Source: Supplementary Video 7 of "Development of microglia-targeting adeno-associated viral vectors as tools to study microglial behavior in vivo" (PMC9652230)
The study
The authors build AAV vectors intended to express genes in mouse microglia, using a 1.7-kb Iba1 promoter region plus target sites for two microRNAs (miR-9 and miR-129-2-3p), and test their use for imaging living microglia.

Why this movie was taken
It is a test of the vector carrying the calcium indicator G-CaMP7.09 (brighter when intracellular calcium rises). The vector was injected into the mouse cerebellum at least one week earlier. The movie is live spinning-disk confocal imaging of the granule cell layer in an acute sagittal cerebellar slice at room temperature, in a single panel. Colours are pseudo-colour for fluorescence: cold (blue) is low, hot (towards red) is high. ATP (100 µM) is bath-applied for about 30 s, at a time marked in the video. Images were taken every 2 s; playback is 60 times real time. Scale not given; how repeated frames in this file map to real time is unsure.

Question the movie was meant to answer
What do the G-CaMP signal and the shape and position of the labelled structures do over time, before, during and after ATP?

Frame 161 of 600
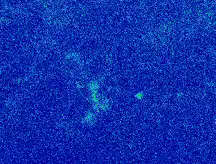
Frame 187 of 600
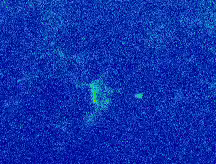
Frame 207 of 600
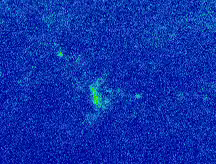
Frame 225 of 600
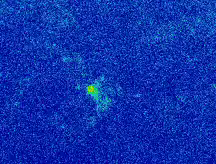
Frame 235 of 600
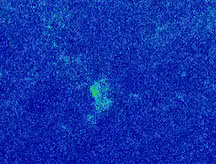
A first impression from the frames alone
Both distal branches carry their brightest compact bulb near greatest reach, before fading or withdrawing. Seen: the side-process swelling brightens around frame 120 as it stops, flashes alone near frame 146, then fades after about 200. The opposite branch, a diffuse patch nearer the soma around 137-154, shows its signal farther out by 171-188, forms its brightest bulb at 206-207 at about its greatest reach, and lies closer to the soma by 291-335. Inference: two branches of one cell may share a sequence of reach, halt, bulb or calcium event, then retraction. In other work microglial tips form bulbs and process calcium can accompany motility, but local calcium marking the turning point of an ordinary sweep would be a specific idea. Only two branches are available, and bulb thickening or focus could mimic calcium.

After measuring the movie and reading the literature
Microglial tip flares do not mark turning points
Two of two branches of one brain immune cell were brightest near their longest reach, but only one brightest moment closely preceded a withdrawal, later extensions mostly lacked the pattern, and bright end-bulbs also appear with a label that ignores calcium.

The decisive tests, a calcium-insensitive fill, z-stacks and calcium perturbation, are not available, so calcium as the cause is untested. What can be counted is timing, in two branches of one putative microglial cell.

The first half of the observation is partly right: 2 of 2 branches have their highest brightness near full reach. The right tip grows around ATP, arrives near frame 117 and stands still to about 199-211, roughly three minutes. Its highest peak, frame 146, lies in that pause. It rises 2.4-fold in one frame and decays in about five while tip position, cell body and background stay unchanged. It looks like a local calcium transient; that is inference. The other branch arrives dim near 167, brightens in place to a maximum at 207, then retreats about 8 px.

The turning-point reading fails for most events. Only 1 of 2 overall peaks closely precedes a retreat; frame 146 comes more than 50 frames before the right tip leaves its plateau, and that tip dims before moving. Of four right-tip peaks, two are during outgrowth, one on arrival and one in the pause. The plateau fills 64% of the tip's visible time, so this is no excess. Reach and brightness are uncorrelated in both branches, though these are weak tests. The second branch re-extends, bright again, before it is lost near 275-280: the reader missed the re-extension, yet bright-before-loss also favours the reader's idea. Of three later right sweeps, two are brightest when short, possibly with cell-body light, and one near full reach.

Other movies are mixed or against. Video 6 has its flux maximum at greatest length, for the reader, but an equal peak after shortening. In Video 8 a bulb peaks ten times within about 2 px, and another bright spot, perhaps a node, never withdraws. In Video 5, with plain GFP, 3 of 7 tips are brightest in the top quarter of their reach, and one shows a near two-fold one-frame jump. So bulbs, and part of the pattern, need no calcium.

The source paper shows ATP responses, spontaneous activity and process movement (Fig. 7 viewed), not tip timing. The nearest opened paper, PMC7402678, already links process calcium mainly with extension; PMC4424843 found bulb speed unchanged when transients were suppressed. What is left as new is one flash in one paused tip. Ordinary local flashes on a bulbous, pausing tip, with thickness and focus changes, explain this best, at about 75%.

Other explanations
1) Local calcium marks or triggers the turning point (about 7%). For: f118 on arrival; NW peak f207 shortly before a retreat and NW bright again before loss at f275-280; Video 6 flux peak at greatest length. Against: f146 precedes departure from plateau by over 50 frames; right tip dims before it moves; f78 and f88 during outgrowth; 2 of 3 later sweeps; Video 8 bulb; no correlation in 2 of 2 branches.
2) Bulb thickening or focus explains everything including the flash (about 15%). For: GFP bulbs, one GFP tip with a 1.97 one-frame ratio, slice drift. Against: 2.41-fold one-frame rise with fixed centroid, decay over five frames, steady soma.
3) Display or compression artefact (about 3%). For: pseudo-colour, red saturation, compressed video. Against: only at the tip, over several unique frames, background flat.
4) NW signal is partly several structures crossing focus (not exclusive; about 30%). For: dim diffuse early patch and a static spot at (78,59). Against: continuous kymograph path f143-171.

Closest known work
Nearest: PMC7402678 (Umpierre 2020; opened, passages): process Ca scored against extension, stability and retraction; Ca most associated with extension, less with stable or retracting processes. Same question; differs in awake cortex, GCaMP6s, populations, and no alignment to tip halt seen in the passages read. PMC4424843 (Pozner 2015; opened, passages): GCaMP5G with tdTomato fill; bulbous endings thicken and spread to injury; PPADS reduced Ca transients without changing bulb velocity, BAPTA slowed it. PMC12772526 (Glia 2026; opened, passages): local process Ca events; motile tips left out of its branch-point analysis. PMC10791787 (opened, passages): slice transients about 5 times more frequent in processes than somata. PMC12461629 (same laboratory; opened, passages): jGCaMP8s, ATP Ca rise and process movement. PMC6386999 (search listing only). Left as new: only the single anecdote of a flash in a paused tip, n = 1 event; the search was limited.

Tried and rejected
Jet colormap inversion (poor residual), replaced by a polyline palette. First NW tracker locked on a static spot, replaced by a baseline-subtracted distal box with pre-arrival null; after about f280 that box no longer follows one tip, so NW position at f291-335 is not measured reliably. Reach-brightness correlations found nothing; frames are autocorrelated and reach varies little on the plateau, so they are weak tests. GFP control: 7 short greedy tracks, different frame interval, descriptive only. Dwell-time comparison is simple arithmetic, not a formal test. Cannot be run here: fill, z-stack, calcium chelation or uncaging.

